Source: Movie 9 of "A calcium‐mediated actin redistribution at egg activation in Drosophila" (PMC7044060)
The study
The authors use live imaging, drugs, genetics and mechanical pressure to study how calcium and the actin cytoskeleton relate to each other when mature Drosophila eggs are activated. Dissected mature oocytes can be activated outside the body by adding a hypotonic activation buffer.

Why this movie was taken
It repeats, with a second actin marker, filming done with the marker F-Tractin. A mature egg chamber expresses Lifeact::mCherry, a small peptide that labels F-actin, in the germline; grey level is Lifeact fluorescence. Activation buffer is added and no inhibitor is used. Single panel, inverted Leica SP5 confocal; the matching figure shows projections of 40 µm depth. The movie covers about 18 min in 35 frames, so roughly 30 s per frame. No clock, scale bar or pole labels are visible. Very bright material outside the egg chamber is ovarian tissue left from the dissection.

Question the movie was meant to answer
Does the F-actin signal in the oocyte change after activation buffer is added, and if so where and when?

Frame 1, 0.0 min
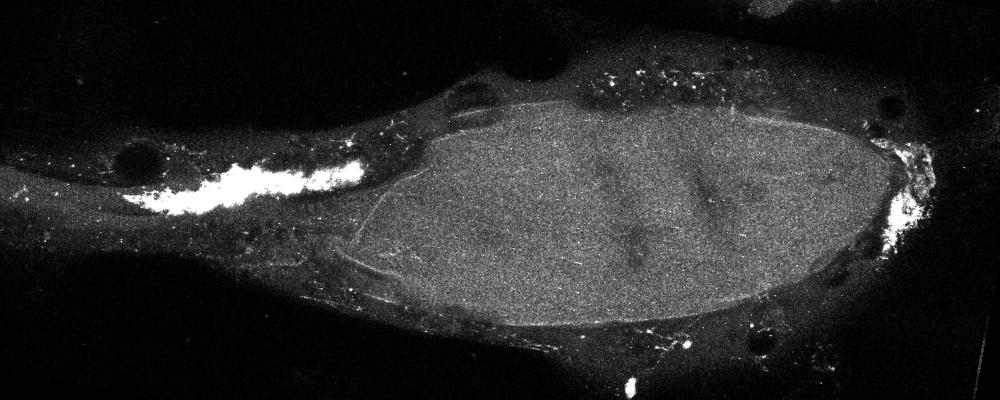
The mature Drosophila oocyte is a single giant cell, arrested in metaphase of meiosis I, packed with yolk and enclosed by vitelline membrane and chorion. From other work, passage into the oviduct normally activates it: the egg takes up fluid and swells, mechanosensitive Trpm channels in its membrane admit calcium, and a calcium wave, usually from the posterior pole, helps restart meiosis and change translation. No sperm is needed. Hypotonic buffer imitates this swelling. Cortical actin underlies the membrane where these events begin, so it could both resist the stretch and respond to calcium; the movie asks whether F-actin changes, where and when.

For now the oocyte looks quiescent. Lifeact gives an almost even haze through the ooplasm, probably a mix of unbound peptide and fine unresolved actin, since Lifeact also binds monomers. The cortex is only a thin, discontinuous bright rim, with no pole or patch clearly enriched, and a few short rods in the interior may be actin bundles. The dim mid-egg patches are probably uneven depth or yolk-rich regions. The narrow end, beside long extensions that resemble dorsal appendages, is probably anterior, making the blunter end posterior. The frame cannot show whether buffer has already arrived.

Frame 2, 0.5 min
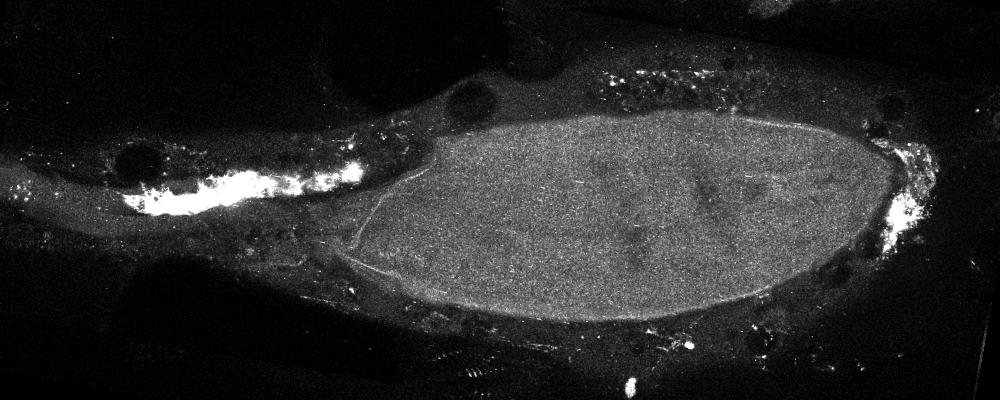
The oocyte shows no clear F-actin response yet. Lifeact remains an even haze through the ooplasm, and the cortical rim is still thin, with neither pole brightening and no front moving inward. The rim looks a little smoother along one flank and has faded near the anterior shoulder. Because the surrounding tissue shifted as well, a small change of focal plane or settling of the egg in fluid explains this better than actin assembly.

The egg's outline changes only slightly, so measurable swelling cannot be claimed. If buffer has arrived, water must still cross the chorion and vitelline membrane before it can stretch the plasma membrane, so some delay would be expected. The short interior rods now lie in different places, which suggests that they drift or pass through the optical section and are not anchored at the cortex. This frame therefore serves as a second baseline, showing how much the signal varies without a response.

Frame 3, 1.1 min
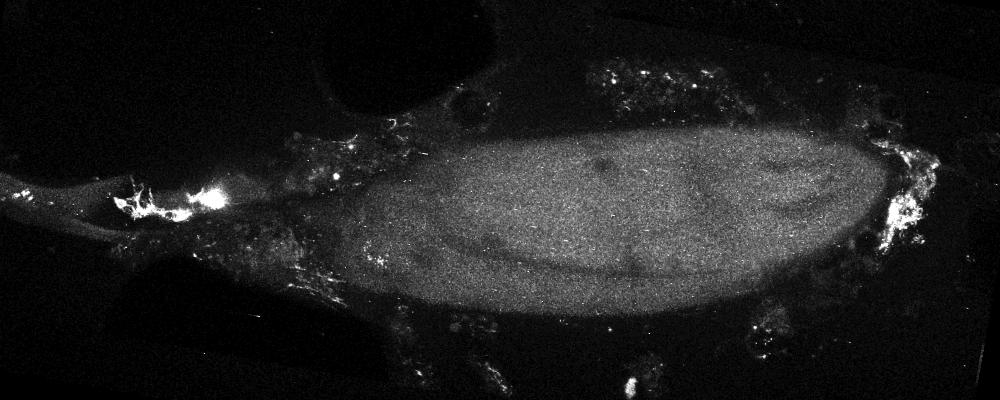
The oocyte has probably just met the activation buffer. The egg, the bright tissue beyond its narrow end and the debris all change together within one interval, and the haze around the egg drops, which fits fluid arriving and shifting the sample, though the frames do not show the addition itself.

The thin Lifeact rim, including the lines at the anterior shoulder, is lost in this one step, and the whole ooplasm dims by almost a fifth. Hypotonic stretch could disperse cortical actin, and in the same study's F-Tractin films the rim is also lost early. But there, as here, the sample moves too, and this egg's section narrows by about a tenth, so a focal plane nearer the surface remains a sufficient explanation. The long curved dark bands along one flank and near the presumed posterior fit it: they are probably shallow folds in the egg surface, cut at a grazing angle. If so, the egg is not yet fully swollen, and water uptake should smooth them out. The dimming has no direction: no pole brightens and no front crosses the ooplasm.

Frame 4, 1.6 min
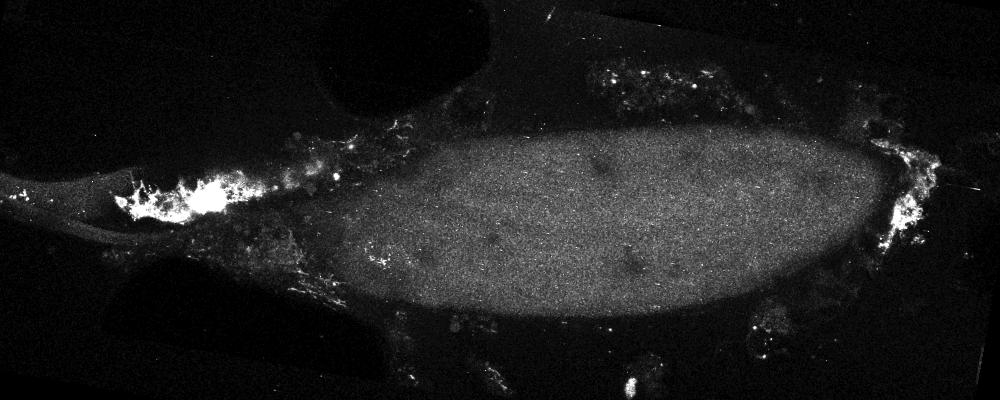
The oocyte has probably begun to take up water: the long curved folds along one flank and near the presumed posterior have almost vanished, leaving a nearly even Lifeact haze with only a few small dark spots. This is what swelling should do, since fluid entering the egg presses its surface outward and flattens the wrinkles before the outline has to grow, and the outline has indeed hardly changed. A focal shift could also hide folds, but the tissue capping the posterior and most fragments around the egg look the same, so smoothing is now somewhat likelier.

F-actin still shows no definite response. No pole or stretch of cortex is enriched, and no front crosses the ooplasm, so the surface seems to change shape before any visible actin change. The bright ovarian remnant beyond the anterior end has spread and filled in, probably by swelling or moving into the plane; it lies outside the oocyte and is not evidence of activation.

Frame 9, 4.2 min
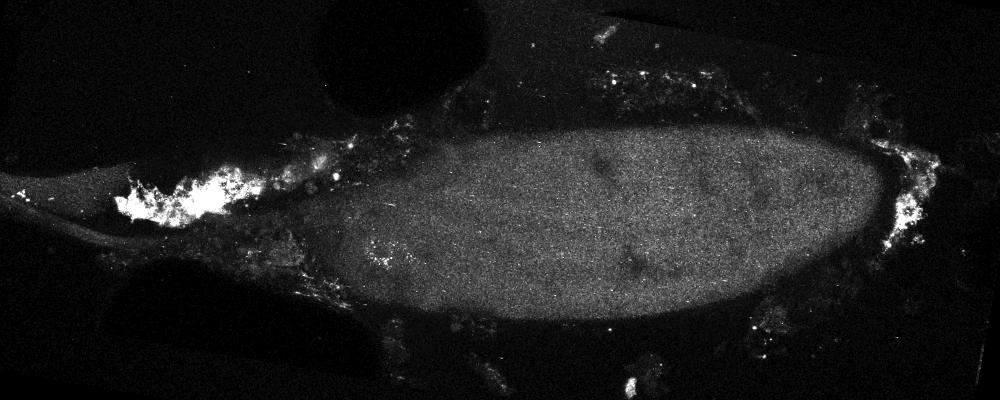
The oocyte begins its first directional F-actin change. After falling evenly until about 2.7 min, Lifeact turns upward in the posterior and middle, by roughly a tenth by 4.2 min, while the anterior half keeps dimming slightly. The rise is weak and has no sharp edge, but it builds frame after frame and reverses the even early loss, so neither bleaching nor random flicker explains it. Probably F-actin is starting to assemble or gather near the cortex from the posterior, about two minutes after the likely buffer contact. Lifeact cannot show calcium, so whether a calcium rise came first is not visible here.

The outline barely changes and the long surface folds do not return, so any early swelling has slowed. Two dark patches along the flanks stay in place, and the posterior mottling lies among the brightening ooplasm; these are probably fixed yolk-rich regions or shallow dimples standing out as the signal around them grows.

The short rods are probably not actin bundles, as I suggested earlier: similar streaks flash for single frames in the surrounding fluid, as drifting particles would.

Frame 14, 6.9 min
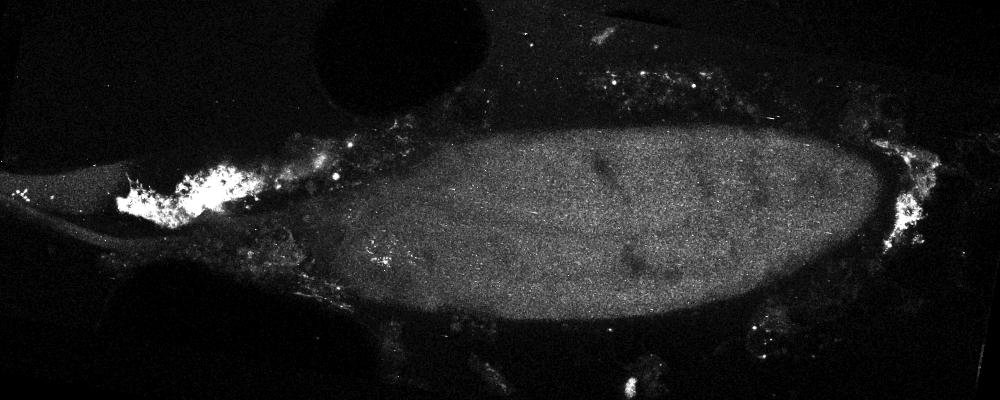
The oocyte's zone of raised F-actin signal moves forward. The posterior end reaches its maximum near 5 min and then slips back by almost a tenth, the ooplasm around mid-egg keeps brightening, and the anterior third stays at its lowest level, only starting to turn up by 6.9 min. Rise, peak and first decline therefore follow one another from posterior to anterior, as expected of a broad travelling band of actin assembly followed by turnover. The change is still only about a tenth and its edges are gradual. Slow tilting of the egg could mimic part of it, but the outline and neighbouring tissue hold still.

The dark patch on one flank extends as an oblique streak toward mid-egg, and fainter streaks lie near the posterior. They deepen only slightly and keep their places while the signal around them grows, so they are more likely shallow surface dimples or folds becoming easier to see than new creasing; a line is also less expected of a yolk-rich region. Lifeact is not enriched along them, so they do not mark the actin front.

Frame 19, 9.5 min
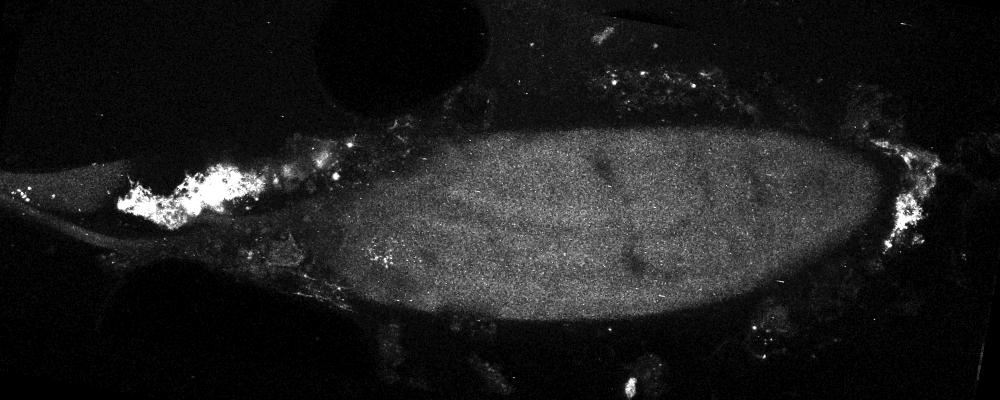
The oocyte's F-actin response reaches the anterior half. Between 6.9 and 9.5 min Lifeact climbs there by about a fifth, the mid-egg is near its maximum, and the posterior end loses about a fifth. Gain ahead and loss behind at the same time describe a crest passing along the egg, which bleaching cannot produce and a focal shift would have to imitate exactly, with the outline and neighbouring tissue steady. Probably F-actin assembles or concentrates near the cortex at the front of the band and disassembles or disperses at its rear.

The lengthwise bands behind the anterior shoulder stand out from about 8.5 min, but the groove between them was already faintly present. Fixed surface ridges are therefore brightening as the crest arrives, the groove less than its flanks. This could mean more actin on the ridges, or simply more cortex in the optical section there.

The oblique mid-egg streak keeps its place, and the posterior mottling fades with the signal around it, as passive surface relief would.

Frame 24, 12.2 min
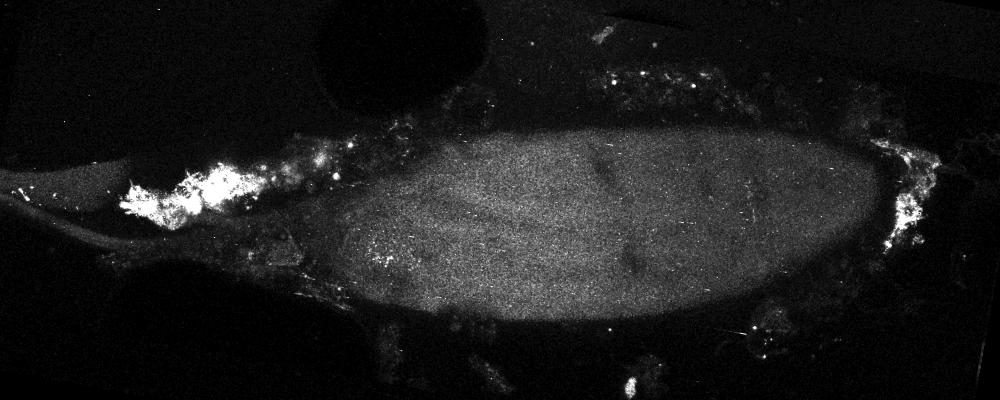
The oocyte's F-actin crest arrives in the anterior while its trailing side sweeps the posterior half. Lifeact in the anterior third rises to its maximum near 11 min, about 30% above its level before the rise, and has only begun to slip by 12.2 min. Behind it the posterior half keeps dimming and starts to level off well below its starting value, leaving a graded step just posterior of mid-egg. Because each region rose before it fell, this reads as a passing band of actin assembly and then loss, not loss alone. Bleaching should dim the whole egg, and the outline and tissue cap do not move. If calcium rose first at this pole, as in other work, the order fits, but calcium is not seen here.

The anterior stripes stay in place and are now most distinct, as fixed ridges carrying extra F-actin signal would be.

A transverse row of fine dots becomes clearer within the dim region and holds its position. Its dots gain brightness themselves while the haze falls, so they are not merely exposed; they could be cortical actin foci forming along a fixed surface line, or a surface seam binding the marker.

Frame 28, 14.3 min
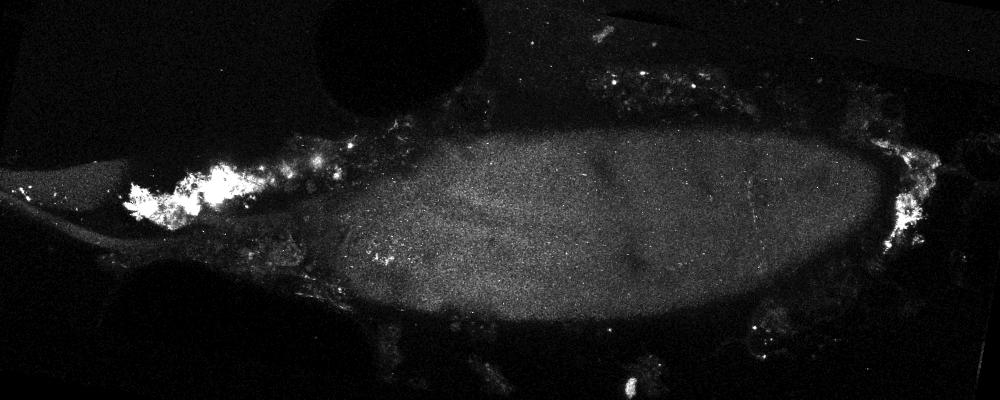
The trailing side of the oocyte's F-actin band moves into the anterior half. Mid-egg Lifeact falls by about a quarter between 12.2 and 14.3 min, the ooplasm just ahead of it by about a fifth, the far anterior by less than a tenth, while the posterior is already level. The step between the halves therefore moves forward and softens. The egg outline and fixed creases stay in place and the surrounding fragments lose little, so tilt, refocusing or bleaching can contribute only a minor part.

These same regions brightened before they dimmed, so this is the rear of a broad wave and not simple progressive loss. Filaments are probably disassembling, or leaving the imaged cortical layer, in the order in which they gathered. A travelling calcium signal that changes actin turnover could set this direction, but calcium is not imaged.

The transverse row of dots near the posterior now reads as a thin line that does not travel, so it is not the front. The anterior stripes fade in place as the crest leaves, while their ridges and grooves keep their positions.

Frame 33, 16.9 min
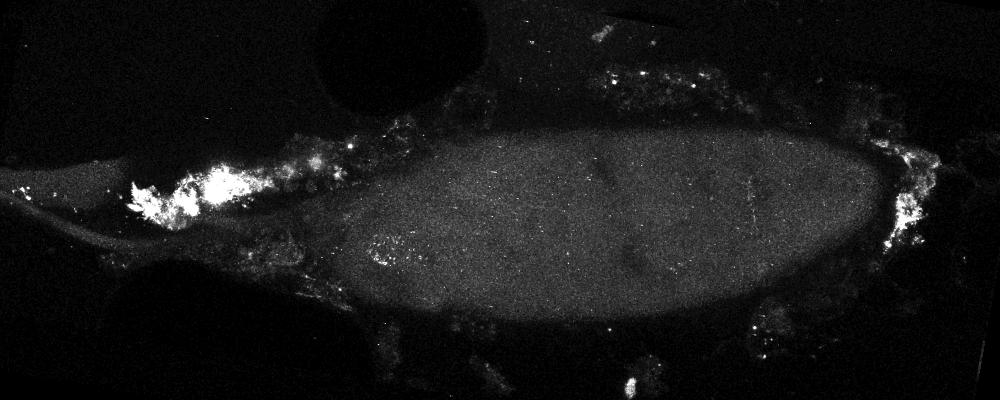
The oocyte completes its posterior-to-anterior Lifeact change. The anterior half, the last to brighten and the last to stay bright, dims mostly between 14.3 and 15.9 min and then slows, while the posterior, already dim, changes little. By 16.9 min the ooplasm is almost even from end to end and the step between the halves has gone. Steady bleaching should have dimmed both halves together, so it cannot explain this order.

The trailing side of the broad F-actin wave has left the anterior, probably as filaments disassemble or spread back into a diffuse pool. Its rear took about seven minutes to go from near the posterior end to the anterior. The middle and posterior settle about a third below their level before the wave, the anterior only about a tenth below, so the wave leaves a changed actin state and not just a passing rise.

The anterior stripes fade with the surrounding signal while the mid-egg creases persist, as expected if the stripes owed their brightness to the wave on fixed ridges. The bright foci near the anterior end shift slightly but stay clustered there, so they are probably surface material and not part of the response.

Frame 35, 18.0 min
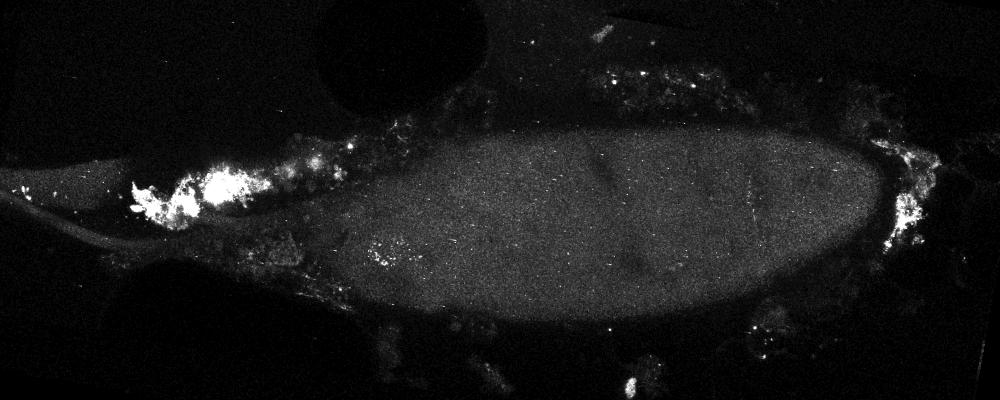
The oocyte has settled over most of its length: Lifeact stays low from the anterior through the middle, with no second crest there and no lasting cortical rim. This plateau weakens bleaching as the main cause of the earlier loss, since continued imaging should have kept dimming the egg.

The exception is the posterior end, which brightens again by about a sixth in this last minute, graded from the pole inward, while the tissue cap beside it does not change. This could be F-actin reassembling first where the wave started. It could also be the posterior swelling or lifting slightly into the optical section, and the movie stops too soon to tell whether the rise would spread or last.

The mid-egg crease and the dark patch on the opposite flank keep their places and depth within frame-to-frame variation. The posterior line of dots also stays put, and its dots remain bright against the low haze.

Overall, the movie supports a broad F-actin wave ordered from posterior to anterior, with a modest rise and then a larger loss; whether calcium drives it cannot be judged here.

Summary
The mature Drosophila oocyte waits in meiotic arrest, with F-actin beneath its membrane. In other work, swelling opens mechanosensitive Trpm channels, and a calcium wave then crosses the egg from the pole(s) (PMC7252351) and helps restart development. Here only F-actin is reported, through Lifeact.

At 0.0 min the oocyte has an even Lifeact haze and a thin, broken cortical rim. Buffer probably arrived near 1.1 min, when the sample shifted, the rim was lost, the whole egg dimmed and long surface folds appeared. By 1.6 min those folds had largely smoothed, as water uptake would predict, although refocusing could contribute.

From about 3 min Lifeact rose in the posterior and middle. The crest passed the posterior near 5 min, mid-egg near 8 min and the anterior near 11 min, growing from about 10% posteriorly to 30% anteriorly. A larger loss followed in the same order: posterior by about 9 min, mid-egg by 12 to 13 min, anterior by about 15.5 min. By 16.9 min the egg was almost even and dimmer; in the last minute only the posterior end brightened again.

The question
Yes: the F-actin signal changes, as a broad wave from the presumed posterior to the anterior, beginning about two minutes after probable buffer contact. Each region first brightens and then dims, so this is a passing wave and not loss alone. The frames at 4.2, 9.5, 12.2 and 16.9 min show it best. Bleaching probably adds a little to the fall, since outside tissue also fades slowly, but it cannot explain the rise, the order or the late plateau.

The crest is broad and low, so it is hard to see in single frames. The early rim loss is confounded by the sample shift. Buffer timing and polarity are inferred from the frames, and one egg without an untreated control cannot show that buffer caused the change, although the study's F-Tractin films show a similar posterior-to-anterior order. In the film that also images calcium, the actin rise lags the calcium rise by about two to three minutes.

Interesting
First, the wave leaves signal about a third below its starting level in the middle and posterior but only a tenth below anteriorly. Assembly followed by stronger disassembly, or movement of actin out of the imaged layer, could do this. I am confident of the order, unsure of the mechanism. Deep imaging with an unrelated mCherry control, and photobleaching recovery before and after passage, would test it.

Second, fixed lengthwise ridges behind the anterior shoulder stand out most as the crest passes, and a transverse row of dots near the posterior brightens while the haze falls. The cortex may gather actin on ridges and then into foci; the study's own movies describe widely spaced foci after activation. My confidence is moderate that these gains are real, low that they are actin. High-magnification cortical imaging with a membrane marker would help.

Third, the posterior end brightens again by about a sixth in the last minute. This could be new actin assembly where the wave began, or the pole lifting into the section; my confidence is low. A longer recording with a volume marker and simultaneous GCaMP would distinguish them.

